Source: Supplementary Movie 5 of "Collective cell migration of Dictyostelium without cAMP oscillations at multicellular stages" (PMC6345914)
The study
The authors image cytosolic cAMP in living Dictyostelium discoideum, a social amoeba, from starved single cells through to migrating multicellular slugs, and ask how cAMP signalling relates to collective cell movement.

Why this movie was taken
It tests an intact slug with cAMP from outside. The slug, on water agar under liquid paraffin, expresses Flamindo2 (green), a cytosolic cAMP sensor that gets dimmer when cAMP rises. A microcapillary touching the agar near the slug, without contacting the slug, injects 10 mM cAMP mixed with the dye TMR (magenta, shows the injected solution); each injection lasts 0.1 s, about 20 pl, repeated at 6-min intervals. Left: DIC. Right: epifluorescence, Flamindo2 and TMR. Frames are 15 s apart for 25.5 min; the printed clock is min:s. The strain is not stated for this movie (presumably wild-type Ax2). Scale bar 50 µm in the movie description, but 100 µm in the matching figure legend, so the scale is uncertain.

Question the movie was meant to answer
Does cAMP applied from outside affect the Flamindo2 signal or the movement of an intact slug, and if so, when and how?

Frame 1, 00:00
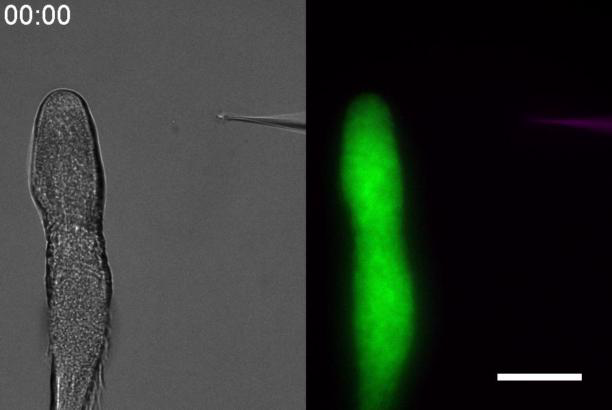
The slug is a migrating collective of starved Dictyostelium cells, probably several hundred to a few thousand in view depending on which scale is right, with prestalk cells mainly in the rounded tip and prespore cells mainly behind. The cells share a slime sheath, seen as a thin smooth outline around the front and as wrinkles and trailing folds further back; the rear lies outside the field.

In aggregating cells, extracellular cAMP binds cAR receptors, which activates adenylyl cyclase ACA. The cells make and secrete more cAMP, passing the signal on, while phosphodiesterases clear it and adaptation ends each response. The receptors also steer chemotaxis. Whether slug cells still relay cAMP and use it to coordinate movement is the issue here. A pulse from the capillary beside the tip must cross the agar surface and the sheath and escape degradation before it reaches receptors. If it triggers synthesis, Flamindo2 should dim, perhaps as a spreading wave.

At present the slug appears unstimulated: TMR is confined to the capillary. Flamindo2 is bright along the whole body, with no sharp dark band to suggest a cAMP wave in progress. The slightly dimmer tip and brighter swellings may simply follow tissue thickness in epifluorescence, so they do not establish cAMP differences. One frame cannot show migration, but the tapered, tip-first form gives its likely direction.

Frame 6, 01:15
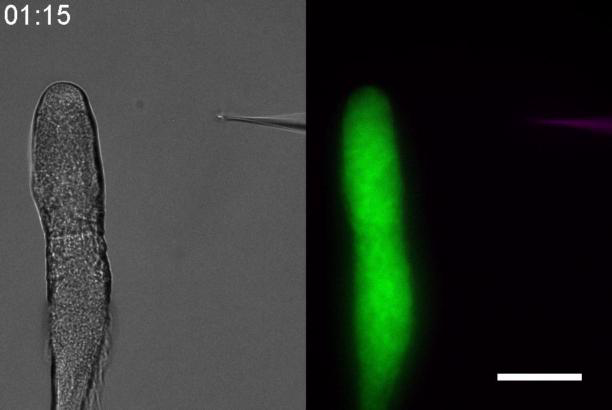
The slug is migrating tip-first, and because TMR is still confined to the capillary, this is baseline movement before any visible cAMP pulse. The tip advances steadily by about 4.5 or 9 µm (depending on which scale is right), roughly 3.6 or 7 µm/min, without bending toward the capillary. The cells inside the body stream forward at a similar pace, about 3 or 6 µm/min, while the waist itself does not advance with them, so the front section lengthens and narrows slightly. In slugs generally, the sheath stays fixed to the substrate while cells crawl forward inside it; a fold in the sheath through which cells pass would probably explain a waist that stays behind.

Flamindo2 becomes a little dimmer over the front, and its brightest zone there shifts back toward the waist. Thinning of the advancing front could produce this, so a modest cAMP rise is possible but unproven. No discrete dark band travels along the body, so relay waves are not evident, although 75 s is too short to exclude periodic ones.

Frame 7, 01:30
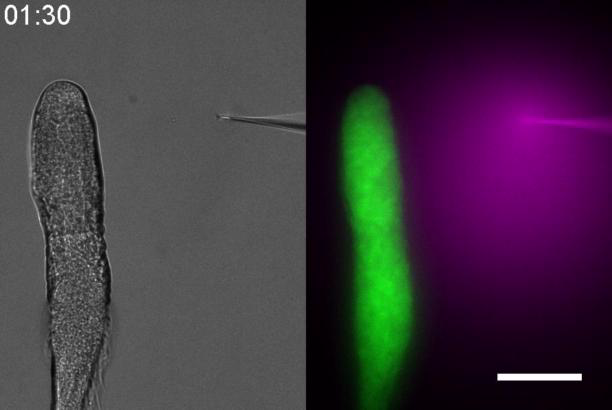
The slug has just met its first outside cAMP pulse and does not yet visibly respond. TMR has spread from the capillary toward the flank, faintly reaching it between tip and waist, as expected for a small molecule diffusing for up to 15 s. cAMP, of similar size, should travel about as fast, although TMR cannot show phosphodiesterase breakdown or passage through the sheath. The injected 0.2 pmol, diluted through a cloud this size, would still average tens to hundreds of micromolar, probably enough near the flank to engage even the lower-affinity cAMP receptors of slug cells.

Flamindo2 stays bright along the body, with no dark patch on the exposed side, so no cAMP rise is evident, even though the overlaid dye light is already close to its maximum. It is early: in developed single cells under a sustained stimulus, adenylyl cyclase activity peaks at about 1 min and cytosolic cAMP at about 2.5 min (PMC3795335). The tip edges forward by about 1 or 2 µm without turning toward the source, close to its baseline pace.

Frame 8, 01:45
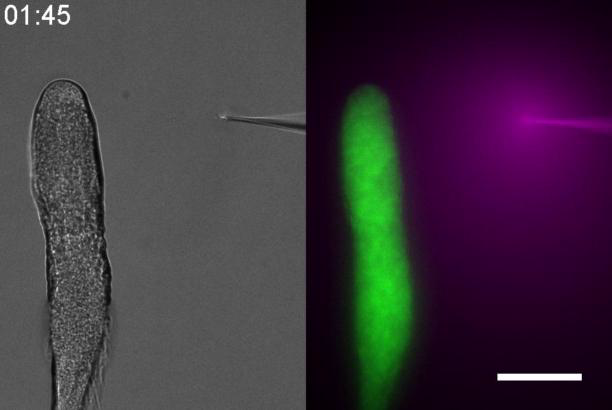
The slug's cells are starting to respond 15 to 30 s after the first pulse. Flamindo2 dims by about 4–6% over most of the body in this one interval, least near the tip and equally on the exposed and far flanks. A fall in Flamindo2 reports rising cytosolic cAMP, and overlaid dye is a poor explanation, because the dye light over the slug was just as strong in the previous frame without any dimming. No dark band travels; the change is nearly simultaneous along the body, as expected if outside cAMP reaches most cells within one interval.

Movement also begins to falter. The tip still gains about a micrometre without turning, but the cells streaming behind it fall from about 3 or 6 µm/min to roughly 2 or 4 µm/min, so migration is no longer undisturbed.

TMR fades by only about a quarter to a third between capillary and flank, and the capillary mouth stays nearly as bright as before, which suggests continued leakage. Diffusion over the roughly 75 or 145 µm to the flank should take seconds to about 10 s, so the nearest cells have probably met their highest dose, but exposure is not over.

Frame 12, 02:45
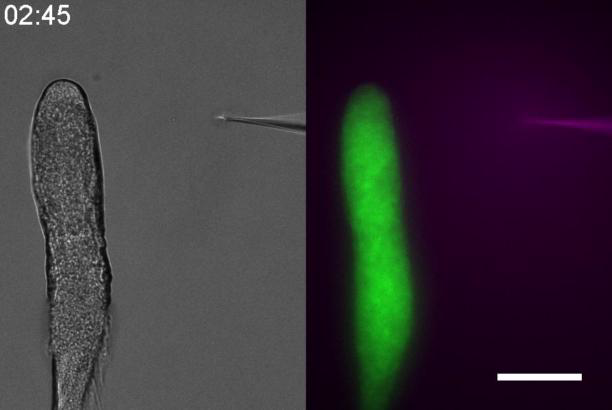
The first cAMP pulse produces a transient, body-wide rise in cytosolic cAMP together with a stall. Flamindo2 falls to about 6–11% below its pre-pulse level by 02:00–02:30, on both flanks and from behind the tip to the rear, with a somewhat smaller dip in the tip itself. It has begun to recover by 02:45. The minimum comes about 45 s after the dye appears, when the dye light over the slug has not increased, so overlay does not account for it. Receptor-stimulated cAMP synthesis, ended by adaptation and phosphodiesterase, is the likely cause. No dark band travels along the body, so cells probably answer the diffusing cAMP more or less together; any contribution from relay cannot be separated.

The tip slows and stops by about 02:15. The cells inside stop too and from 02:30 slip slightly backward, so the whole collective stalls, not only its tip. Outside cAMP could mask the cues that orient the cells or make them briefly round up. Slugs also pause spontaneously, so one stop after one pulse does not establish cause.

TMR holds around the capillary until 02:00, then fades, though a clear haze remains at 02:45. Leakage probably prolonged the exposure.

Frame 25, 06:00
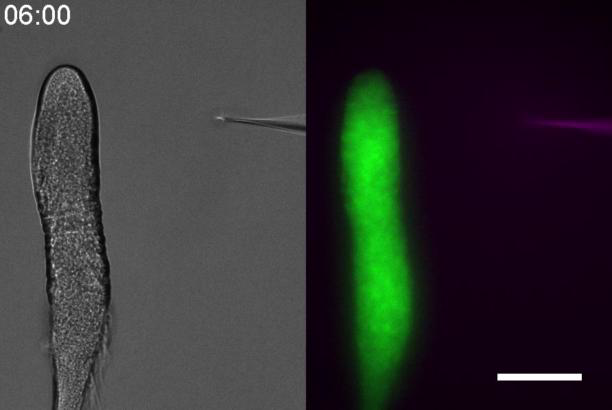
The slug's cytosolic cAMP returns to its starting level and then migration resumes, which fits a temporary response to cAMP better than a permanent stall. Flamindo2 recovers along the whole body by about 03:30–03:45, as expected when receptors adapt and phosphodiesterases clear cAMP. The cells inside stop slipping back by 03:15 and pick up from about 03:45. The tip stays put until then and advances to 06:00 by about 8 or 17 µm, reaching about 4 or 8 µm/min, at least the baseline rate. Movement therefore recovers slightly after cAMP does. The tip goes straight ahead without turning toward the capillary, while the waist lags.

After this recovery, Flamindo2 keeps brightening behind the tip and dims for a time at the waist. That slower change is probably redistribution of tissue as cells move into the front, although local cAMP differences are possible. No dark band travels, so relay waves remain unsupported. The TMR haze fades gradually and is faint by 05:00. A second pulse must test causality.

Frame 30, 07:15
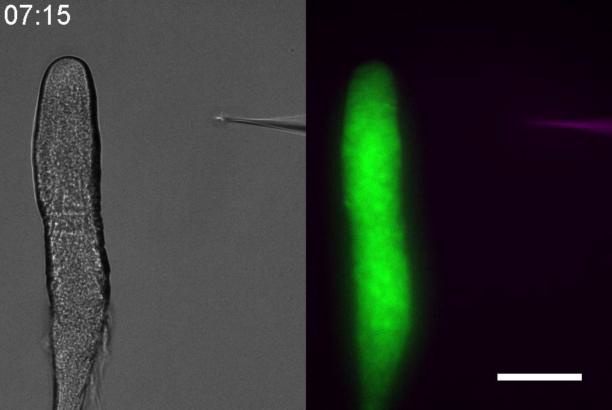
The slug is now migrating steadily again, having recovered from the pause and not yet met a second pulse: TMR stays inside the capillary apart from a faint residue in the agar. The tip advances straight by about 5 or 10 µm (roughly 4 or 8 µm/min), holding the pace it had regained by 06:00, while the transverse folds at the waist stay in place, as expected if cells crawl forward within a fixed sheath.

Flamindo2 brightens gradually, by roughly 3–10%, from behind the tip through the waist and into the rear swelling, while the rear taper dims slightly. Cells moving forward out of the taper could produce this, and the front broadens a little, but a slow fall in basal cAMP cannot be excluded. This drift is much slower than the dip and recovery that followed the first pulse. The advancing tip stays dim and its dim zone lengthens. Thinner tissue there probably contributes, though higher cAMP or weaker sensor expression in prestalk cells is possible. No dark band travels along the body, so this slow change does not look like relay. The slug is now in a good state to test a second pulse.

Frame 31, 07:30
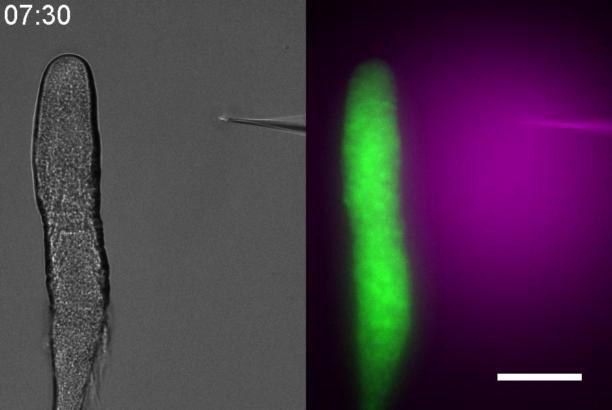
The slug has just met its second outside cAMP pulse, exactly 6 min after the first, and this time it is migrating steadily when the pulse arrives. TMR floods the agar between capillary and slug, centred slightly rearward of the capillary mouth, and its fainter fringe reaches the flank from behind the tip to the rear swelling. More dye lies near the flank than at the first pulse. Cells along much of the exposed side have therefore probably met cAMP, with the highest dose nearer the waist than the tip.

The tip still moves straight ahead by about 1 or 2 µm, its previous pace, and the cells inside were streaming forward normally up to this frame, so migration has not yet stalled or turned toward the source. Flamindo2 shows no convincing dimming, dark patch or travelling band; its slightly paler look is overlaid TMR light. At the first pulse, too, the sensor was unchanged in the first dyed frame and dimmed over the next 15 to 45 s. A stop and dimming on the same schedule would strengthen the causal case.

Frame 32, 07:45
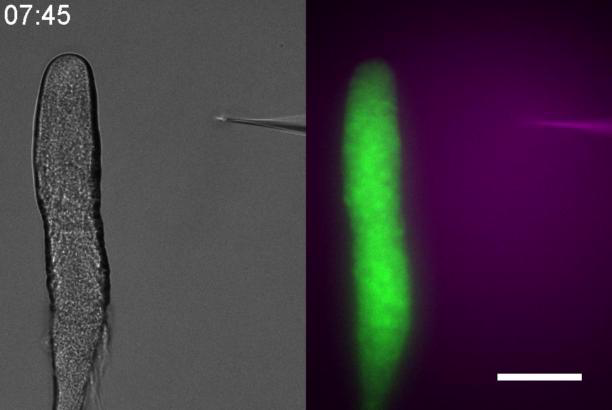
The slug repeats its response within 15 to 30 s of the second cAMP pulse. Flamindo2 dims by about 6–10% in the section behind the tip and by only about 2–3% at the waist and in the rear swelling, so cytosolic cAMP is probably rising, most clearly in the front part of the body. The dimming is equal on the exposed and far flanks and no dark band travels. It develops while dye light over the slug is already decreasing, so overlay is an unlikely cause.

Movement falters at the same time. The tip gains well under a micrometre, or just under one at the larger scale, and the cells streaming behind it slow to roughly half their earlier pace. The slug does not turn. Having the same two changes on the same schedule after a second pulse makes coincidence less likely.

TMR has already fallen steeply to a broad, almost flat haze. If cAMP has spread similarly, the flank now meets a lower, more even dose that offers little directional cue, although receptors engaged earlier could still be driving synthesis.

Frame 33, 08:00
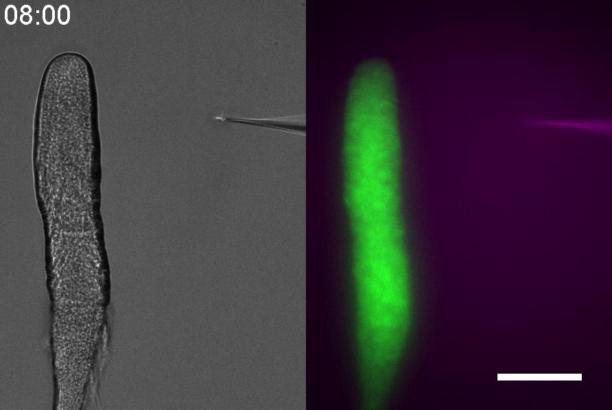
The slug's cells come almost to a halt 30 to 45 s after the second cAMP pulse, as Flamindo2 approaches its minimum. The sensor is now about 8–14% below its pre-pulse level behind the tip, about 5% lower in the tip and only 2–4% lower at the waist and in the rear swelling. Cytosolic cAMP has therefore probably risen mainly in the front part of the body, for reasons the movie does not show. The two flanks match and no dark band travels, so the pattern does not look like a wave spreading from the exposed side.

The tip gains less than a micrometre, whereas the pace before the pulse would have carried it 1 or 2 µm in 15 s. Behind it, cell streaming has dropped to about a quarter of its earlier rate. The slug still does not turn toward the source.

TMR drops again to a weak, nearly flat haze, so the cells probably meet a fast-falling, barely directional stimulus. The stall and the cAMP rise therefore both develop as an after-effect of the early exposure or of lingering low cAMP.

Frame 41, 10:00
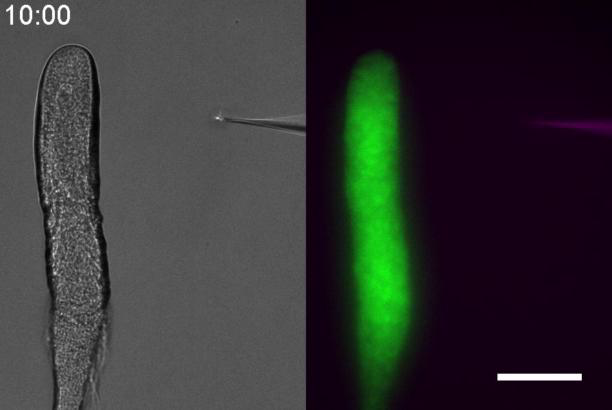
The second cAMP pulse stalls the cells inside the slug, although the tip only slows. Cell streaming stays close to zero until about 08:30, then recovers from 08:45 and exceeds its pre-pulse rate from about 09:30. The tip creeps about 2 or 4 µm between 08:00 and 09:00 and still runs at only about 2.6 or 5 µm/min at 10:00, below its pace before the pulse. The tip therefore partly uncouples from the body during the stall, perhaps by stretching. It shifts slightly toward the capillary side, too little to call chemotactic turning.

Flamindo2 reaches its minimum at about 08:15, roughly 10–15% down behind the tip, and largely regains its level near the tip by 09:00–09:15, as streaming restarts. This repeats the first response and supports a transient cAMP rise, with no travelling dark band. A slower dimming then begins in the middle of the body as cells move through it. Two matched responses strengthen the case that outside cAMP transiently raises cytosolic cAMP and halts cell movement, though not that one causes the other. TMR continues to fall, leaving a faint haze by about 09:00.

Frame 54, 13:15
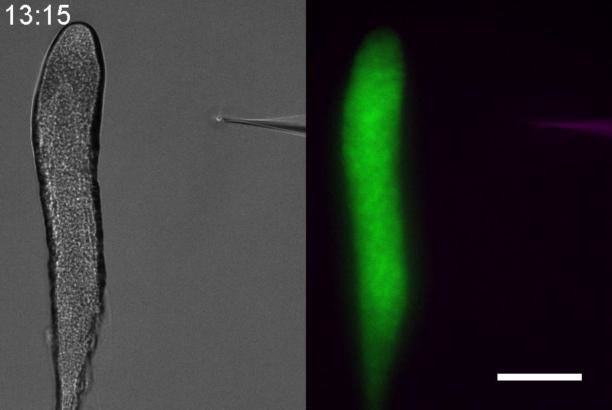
The slug accelerates now that the outside cAMP has gone, with TMR confined to the capillary. Its tip gains about 14 or 29 µm, at roughly 3.5 or 7 µm/min until 11:30 and then about 5 or 10 µm/min, faster than baseline. Cells at the waist stream faster still, up to about 9 or 18 µm/min. This supports a reversible stall after the second pulse, though natural variation in speed could contribute. The tip veers modestly toward the capillary side, but it has already passed the mouth and no gradient is visible, so ordinary wandering fits better than chemotaxis.

The rear swelling narrows and the waist straightens: cells from the rear are catching up with the front, which is what their higher speed would produce, and the constriction was temporary.

Flamindo2 dims gradually, most clearly in the narrowing rear, and the tip stays dimmest. Thinning tissue probably contributes, with a slow cAMP rise or bleaching also possible. It comes long after the acute dip has ended and does not reverse, and no dark band travels, so it is a different process from the response to the pulse.

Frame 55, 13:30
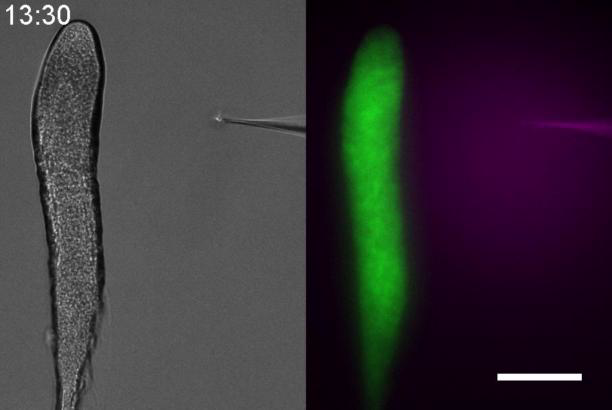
The slug meets its third outside cAMP pulse while migrating at its fastest pace so far, and it shows no response yet. TMR spreads as a broad, faint cloud centred a little rearward of the capillary mouth, about half as bright near the flank as at the first pulse, and its weak fringe reaches the exposed flank. The tip still moves straight ahead by about 1 or 2 µm in 15 s, close to its previous pace, with no turn toward the source, and the cells behind it were still streaming fast up to this frame.

The slug has advanced well past the capillary since the earlier pulses, so the tip probably receives less cAMP than the cells behind it, which are mainly prespore. In slugs generally, the tip directs the rest of the body. A weaker stall this time could therefore mean that the tip has to be stimulated, although a lower overall dose or adaptation could give the same result.

Flamindo2 keeps its pattern, with no darkened flank or travelling band. At the earlier pulses it likewise held in the first dyed frame and dimmed only over the following 15 to 45 s.

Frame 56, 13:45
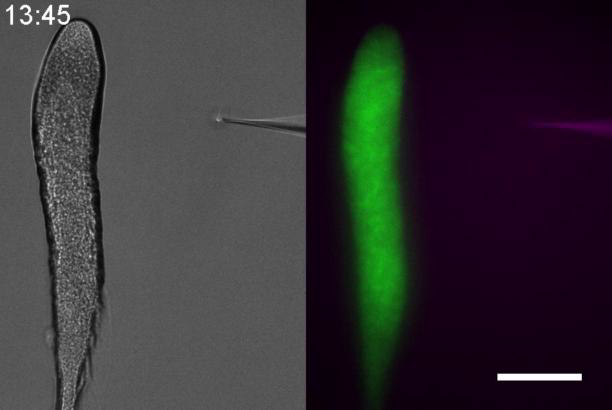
The slug responds to the third cAMP pulse within 15 to 30 s, despite the smaller dose. Flamindo2 dims by roughly 5% over most of the body, a little more toward the rear and with little difference between the flanks, against a slow fading that was already under way. Cytosolic cAMP is therefore probably rising again. No dark band travels, so the response again looks simultaneous, not like a wave.

The cells behind the tip slow to about two thirds of their earlier streaming rate. The tip itself gains another 1 or 2 µm, only slightly less than before, and heads straight on without turning toward the source, so the body responds before the tip visibly does.

TMR falls to about half its first level and leaves a weak, flat haze. The cells have probably met a weaker and shorter cAMP exposure than at the second pulse, as the fainter initial cloud suggested. That Flamindo2 still dims with so little dye over the slug argues further against overlaid dye as the cause of the dimming.

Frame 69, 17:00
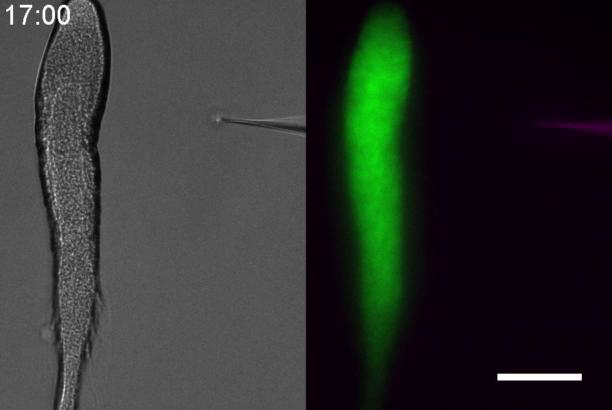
The third cAMP pulse produces a clear transient response. Flamindo2 reaches its minimum at about 14:00–14:30, roughly 7–12% below its pre-pulse level along the body and less close behind the tip, then recovers over the middle and front by about 15:15. No dark band travels and both flanks change together. The cells behind the tip slow from about 7 or 15 µm/min to about 2.4 or 5 µm/min at 14:00–14:45, a loss of two thirds, and regain their speed by about 16:00. The tip slows less, to about 3 or 6 µm/min, then returns to 5 or 10 µm/min from about 15:30, without turning toward the source.

Three pulses have now each been followed by a dip in Flamindo2 and a slowing of cell movement on the same schedule, which is hard to attribute to spontaneous pauses. The cells keep moving this time, which could reflect the lower dose, their higher starting speed or reduced sensitivity.

Flamindo2 then rises beyond recovery, strongest in the front swelling, where cells gather while a waist reappears behind it and the rear narrows. Thicker tissue therefore probably contributes to that later increase, and the constriction evidently recurs.

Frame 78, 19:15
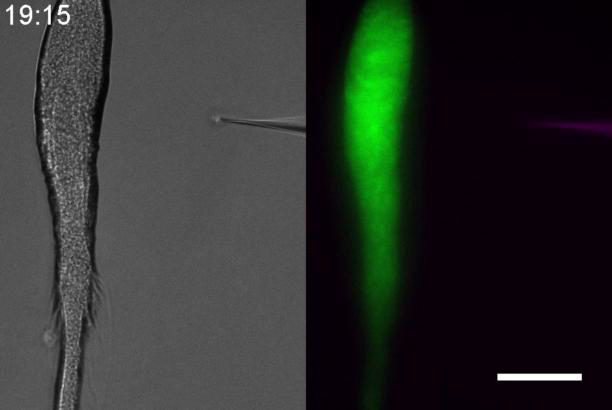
The slug keeps migrating forward in the gap before the next pulse, and its rear cells are moving up behind a broad front. The tip leaves the field almost at once, so its speed and any turn can no longer be measured directly. The rear keeps narrowing, and its long taper shifts forward. Loose sheath folds now appear beside tissue that was wider before, as expected if cells crawl out of a sheath that stays on the agar. The waist notch smooths out, probably as cells stream through it.

Flamindo2 dims steadily along the thinning rear and brightens moderately behind the front, peaking where the body is still broad. This opposite change follows tissue thickness, strengthening that explanation over a body-wide fall in cAMP, although local differences in cAMP remain possible. Fine oblique streaks in the front swelling do not form a travelling dark band.

TMR stays in the capillary, so nothing here is an acute response. Another pulse now would reach mainly the body behind the tip.

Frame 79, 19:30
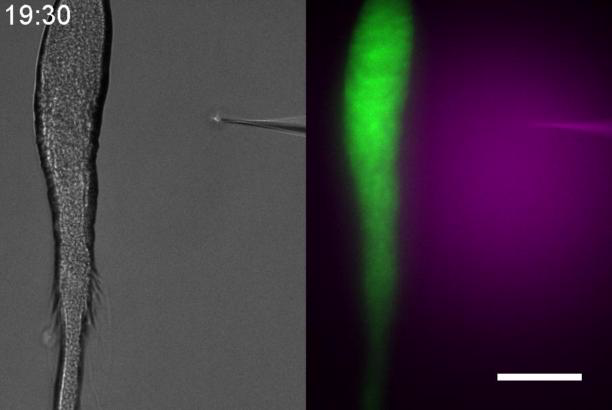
The slug meets its fourth outside cAMP pulse, again 6 min after the last, with its tip already beyond the field, so the dose falls mainly on the body behind it, presumably rich in prespore cells. TMR fills the agar beside the slug in a broad cloud centred rearward of the capillary mouth, nearly twice as bright near the flank as at the third pulse. Its weak fringe reaches the flank from the broad front part down along the taper.

Flamindo2 keeps its pattern, brightest where the body is broad, with no darkened exposed flank and no travelling band. Its slightly paler look along the taper is again probably overlaid TMR light, so no immediate cAMP rise is evident; at the earlier pulses dimming followed over the next 15 to 45 s.

Up to this frame, the cells in the broad part stream forward at about 6 or 13 µm/min, while the body outline and sheath folds barely shift. Even without the tip, any stall can therefore be judged from the movement of the cells inside the sheath.

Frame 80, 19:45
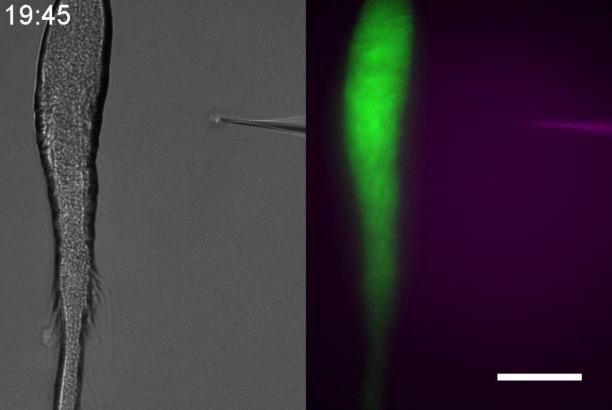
The slug's cells respond to the fourth cAMP pulse within 15 to 30 s, although the tip is out of view. Flamindo2 dims by about 3–5% over the broad part and somewhat more down the taper, equally on both flanks and without a travelling band. The taper is also losing tissue, which exaggerates its share, but the sudden start along the visible body fits another rise in cytosolic cAMP. The taper loses its slightly pale look as TMR fades, which supports overlaid dye light as the cause of that.

The cells in the broad part slow to about half their earlier streaming rate, from about 6 or 13 to 3 or 6 µm/min. Because the outline and sheath folds hold still whether or not cells move inside them, this slowing shows only in the cells themselves.

TMR has collapsed from a broad cloud to a weak, almost flat haze reaching the flank. If cAMP has spread similarly, the cells now meet a much lower dose with little directional cue. More haze remains than at this stage after the third pulse, so exposure is probably somewhat greater.

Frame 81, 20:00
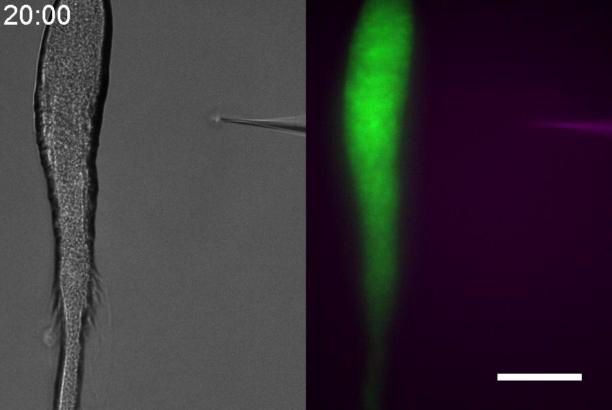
The slug's cells, now 30 to 45 s past the start of the fourth cAMP pulse, are close to a standstill while Flamindo2 continues to fall. The sensor is about 4–8% below its pre-pulse level in the broad part and about 10% lower in the taper, where thinning tissue adds to the change. It dims on both flanks together and no band travels, so cytosolic cAMP is probably raised through the visible body, not only on the exposed side.

The cells in the broad part now stream at only about 1.5 or 3 µm/min, roughly a quarter of their rate before the pulse. The response does not need the tip to lie near the source, although the hidden tip may also have been reached or may have slowed in turn.

TMR thins further to a faint, nearly even haze between capillary and flank. If cAMP has followed, and phosphodiesterase has removed some of it, the cells now meet a falling stimulus with almost no direction to it, and the response depends mainly on receptors engaged earlier.

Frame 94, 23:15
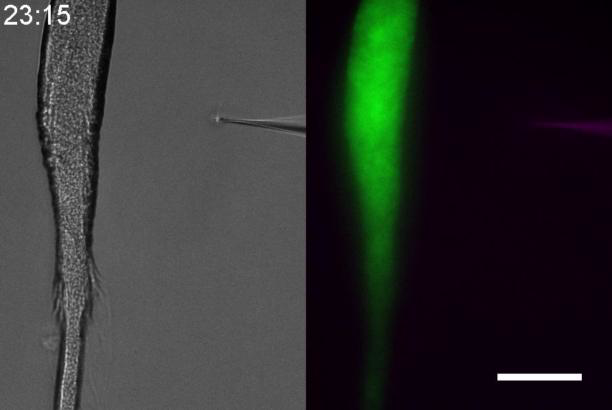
The slug body completes a full transient response to the fourth cAMP pulse. Flamindo2 stays lowest until about 20:15, then recovers and by 21:00–21:15 is at or above its pre-pulse level in most of the broad part. The dip and recovery match the earlier pulses in timing and again run through the visible body together, with no dark band, so cells appear to answer the outside cAMP without a visible relay wave. TMR sinks to a faint residue by about 22:15.

The cells nearly stop between 20:00 and 20:30, at about 1 or 2 µm/min, then pick up to about 3.5 or 7 µm/min by 21:00–21:30 and slightly more by 23:15, still below the pace before the pulse. The stall is therefore as deep as after the second pulse and deeper than after the third, so the response has not faded with repetition; the third may have been milder because its dose was lower. The long taper thins and its narrow end, with fresh sheath folds, shifts forward mostly late in the interval.

Later, Flamindo2 fades along the thinning taper, again following cells moving up through the sheath better than a shared cAMP change.

